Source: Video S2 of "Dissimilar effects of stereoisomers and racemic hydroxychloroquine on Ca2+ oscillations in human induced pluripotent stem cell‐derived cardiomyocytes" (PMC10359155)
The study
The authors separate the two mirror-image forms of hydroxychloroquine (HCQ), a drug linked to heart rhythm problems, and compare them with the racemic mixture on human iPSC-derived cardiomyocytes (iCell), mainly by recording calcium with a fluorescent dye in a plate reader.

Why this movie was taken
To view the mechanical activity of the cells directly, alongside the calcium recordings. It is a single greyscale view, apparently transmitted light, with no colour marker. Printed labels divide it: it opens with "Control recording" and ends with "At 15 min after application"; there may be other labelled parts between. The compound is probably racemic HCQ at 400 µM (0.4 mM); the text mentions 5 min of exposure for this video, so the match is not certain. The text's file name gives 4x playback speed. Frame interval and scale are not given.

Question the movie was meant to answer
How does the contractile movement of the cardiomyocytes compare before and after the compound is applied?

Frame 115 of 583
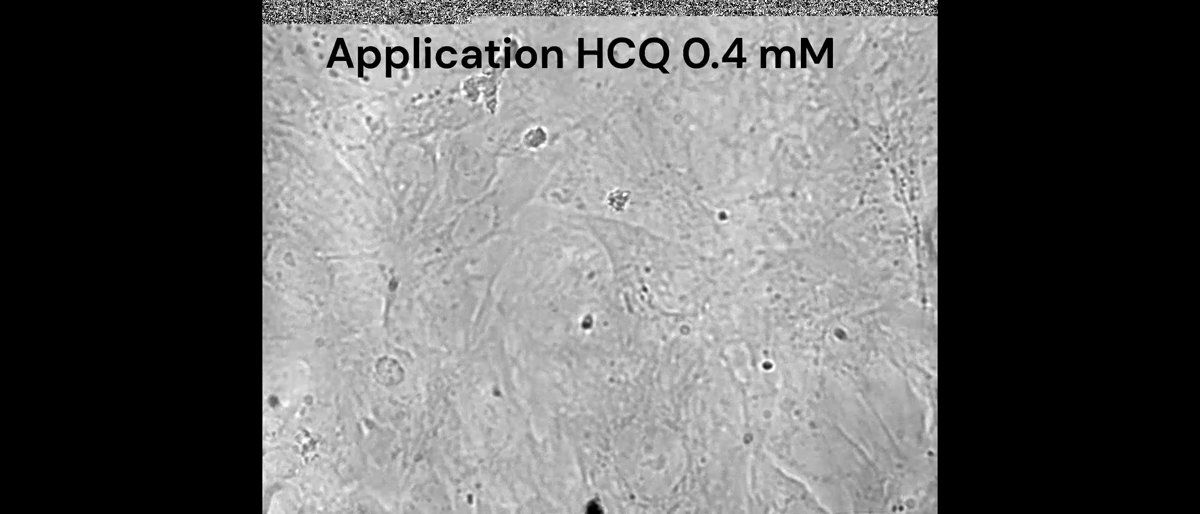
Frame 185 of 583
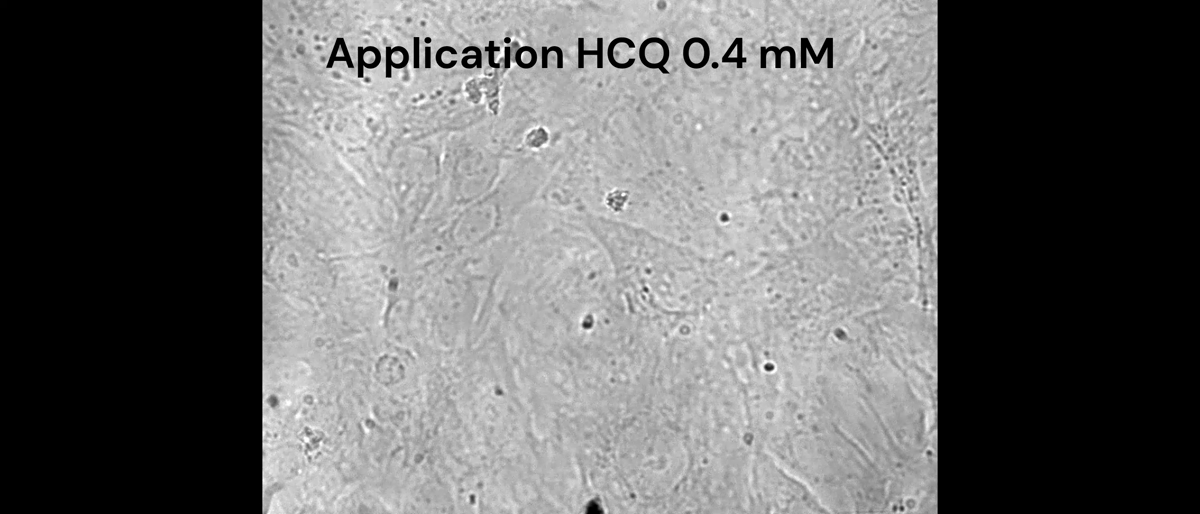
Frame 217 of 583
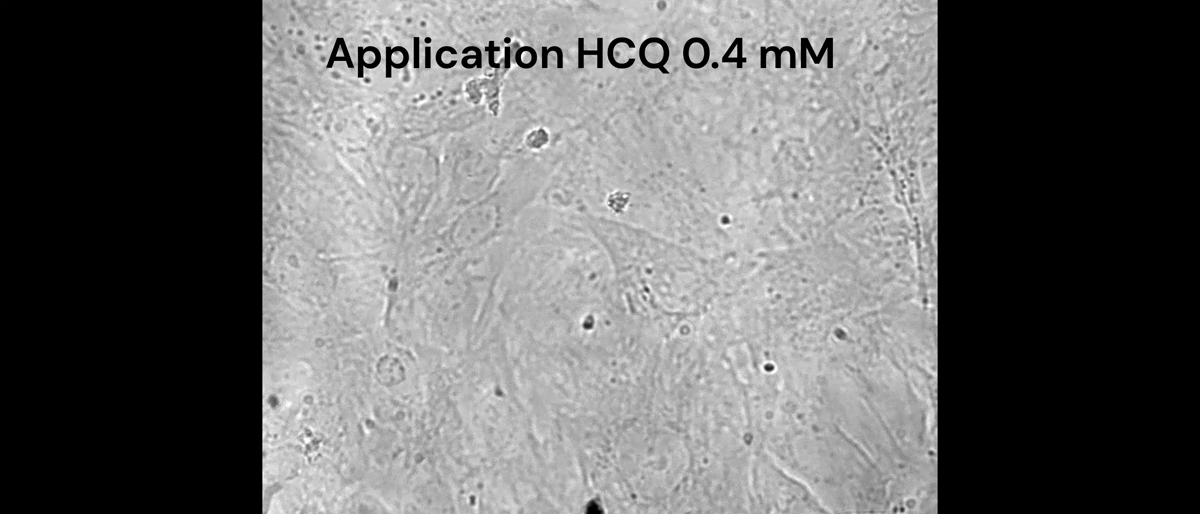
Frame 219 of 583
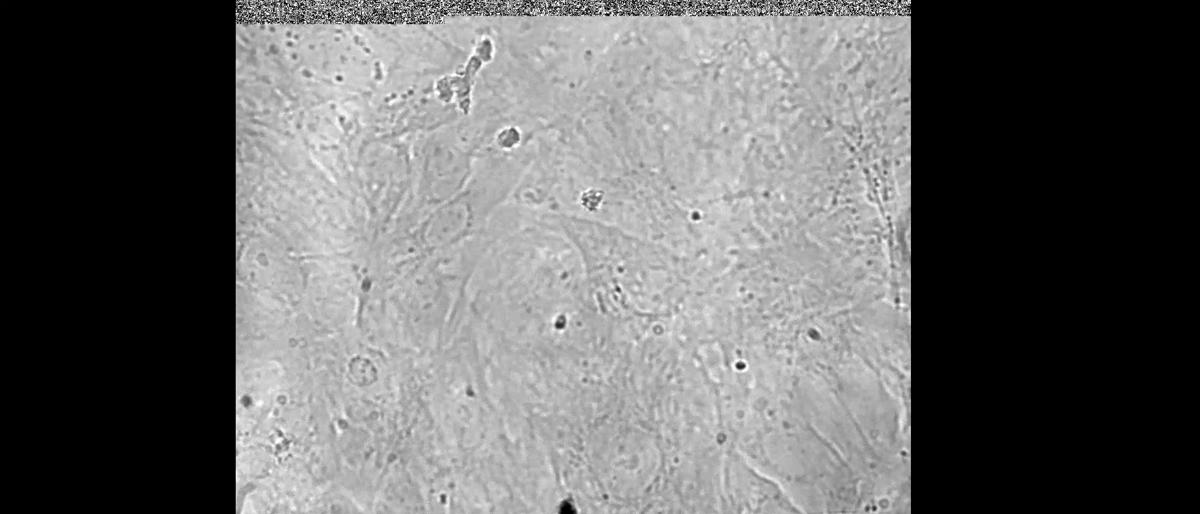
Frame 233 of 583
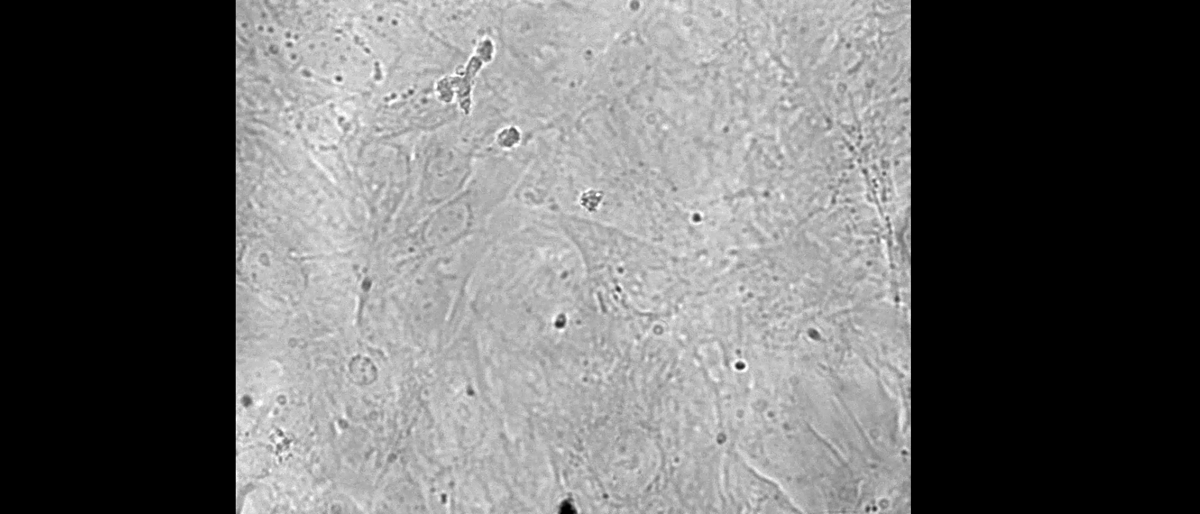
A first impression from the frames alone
The early treatment parts replay the untreated recording at falling speeds. Seen: the random noise band of frame 1 returns at frames 115, 219 and 335, and cell positions, drift and beat phase restart with it. Replay is about half speed from 115 and about 4.5 times slower from 219, and only two images appear from 335 to 443. Inference: the file was probably wrongly assembled. The resulting impression of progressively longer beats and pauses imitates gradual slowing by a channel blocker, so it could mislead viewers about the time course.

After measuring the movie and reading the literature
Drug video replays untreated heart cells, slowed down
In one published movie said to show heart cells slowing after hydroxychloroquine, the three parts labelled application, 1 minute and 5 minutes are the untreated recording played again at about half, a quarter and almost zero speed; only the 15-minute part is a different recording.

What cannot be tested comes first: without the authors' original files, how this movie was assembled stays unknown.

Spontaneously beating heart cells given a channel-blocking drug should beat less often, with longer contractions and pauses. Video S2 seems to show that: a beat every 22 video frames before hydroxychloroquine, every 45 at 'application', about every 100 at '1 min' and a standstill at '5 min'. In this movie, 3 of the 4 drug-labelled parts are instead the untreated recording, played again more slowly each time.

Three features show it. First, the control opens with a strip of random pixels. The same strip opens 3 of 3 suspect parts (r=0.997, 0.96 after alignment, 1.000), whereas the 15-min clip opens with an unrelated one (r=0.056). Second, frames 115-443 follow the control in strict order: control frames 2-53 at 1/2.00 speed, 2-27 at 1/4.46 speed, then two images held for 61 and 48 frames. The best match beats every control frame more than 8 away in 329 of 329 frames. Third, biology and equipment slow together. One relaxed interval lasts 15, 30 and 74 frames, and stage drift slows as predicted in both moving parts. A drug can lengthen a beat; it cannot slow stage drift.

Some results are weaker. Three of 329 frames fall just below the strictest floor, one lies off the line, raw pixel differences overlap with control, and one beat's motion map does not discriminate. None favours independent recordings.

The only independent drug clip, from frame 444, shows the same field shifted and no contraction: 0.3 px against 2.5 px in a control beat. If playback is 30 frames per second at 4x (inference), the control rate is 20 per min, near the paper's 19, and this clip lasts about 14 s. It fits late arrest but cannot show that arrest is permanent.

The paper says Video S2 shows contraction 5 min after 400 µM racemic drug and cites concordance with calcium. The '5 min' part holds no 5-min data apart from a label overrun. The calcium curves come from a plate reader and are neither supported nor undermined here; another group saw slowing in such cells at 10 µM. Video S1 is the same control recording, looped.

The first reader's observation and interpretation hold, with boundaries off by one frame. Placeholder clips, a wrong source file or an illustrative edit all fit; intent is untested. As biology this is an artefact and scores low. In practice, nobody should measure the time course of contractile slowing from this movie, and the file merits a query to the authors.

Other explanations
A. Independent recordings of cells truly slowed by HCQ: below 0.01. For: the paper's calcium data show slowing (19.3 to 2.3 per min at about 300 µM racemate, 5 min, Table 3). Against: noise repeats in 3 of 3 parts, and stage drift and image-hold times slow by the same factors as the beat.

B. A recorder that writes the same buffer noise at each start, with independent content below: about 0.01. Against: the 15-min clip starts with a different band (r=0.056), and the content below the band maps frame by frame in 329 of 329 frames.

C. Damage by the journal or this decoding: about 0.01. Against: labels and layout change with the clips, and S1 plays normally.

D. The 15-min clip is also a control copy: below 0.02. It has a different noise band, brightness and position (54, 68 px shift) of the same field, and no beat.

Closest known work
Nearest opened: PMC10359155 (source). Same movie; presents it as contraction after drug, with no notice of replay. What is left as new: the frame-level proof that 3 of its 4 drug parts are slowed control footage. Searches for a correction or expression of concern found none, but cover PMC only; journal notices and comment sites were not searched.

PMC8877825 (opened by passages): video motion analysis of iPSC cardiomyocytes given HCQ for 7 days. Same drug and cell type; beating rate rose at 10 µM and some cultures stopped. Different dose and time.

PMC9130770 (opened by passages): 10 µM HCQ lengthened the beat interval by 55% in iPSC cardiomyocytes. Same direction as the calcium result.

PMC4941872 (not opened, abstract): image duplication in 3.8% of papers screened; same kind of problem, in figures. PMC13558592, PMC12846185 (not opened): detection methods for duplicated or tampered video.

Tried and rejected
- Raw pixel difference: replay 2.0-4.6 grey levels against control self-match 3.1-5.2. Overlapping, because of recompression and a 0.24 px layout shift; replaced by residual correlation.
- Frame match of the 15-min clip (0.15) as sole negative control: weakened by the field shift found in a check.
- Whole-field PCA hinted at a slow beat at 464-490 in the 15-min clip. Displacement maps show only one small moving object near the right edge.
- First S1 match gave scattered hits, because different reference means were subtracted; direct correlation gave 19 of 19.
- S1 beat count was spoiled by drift or looping and not used.
- Phase correlation failed to register the 15-min field; template matching succeeded.

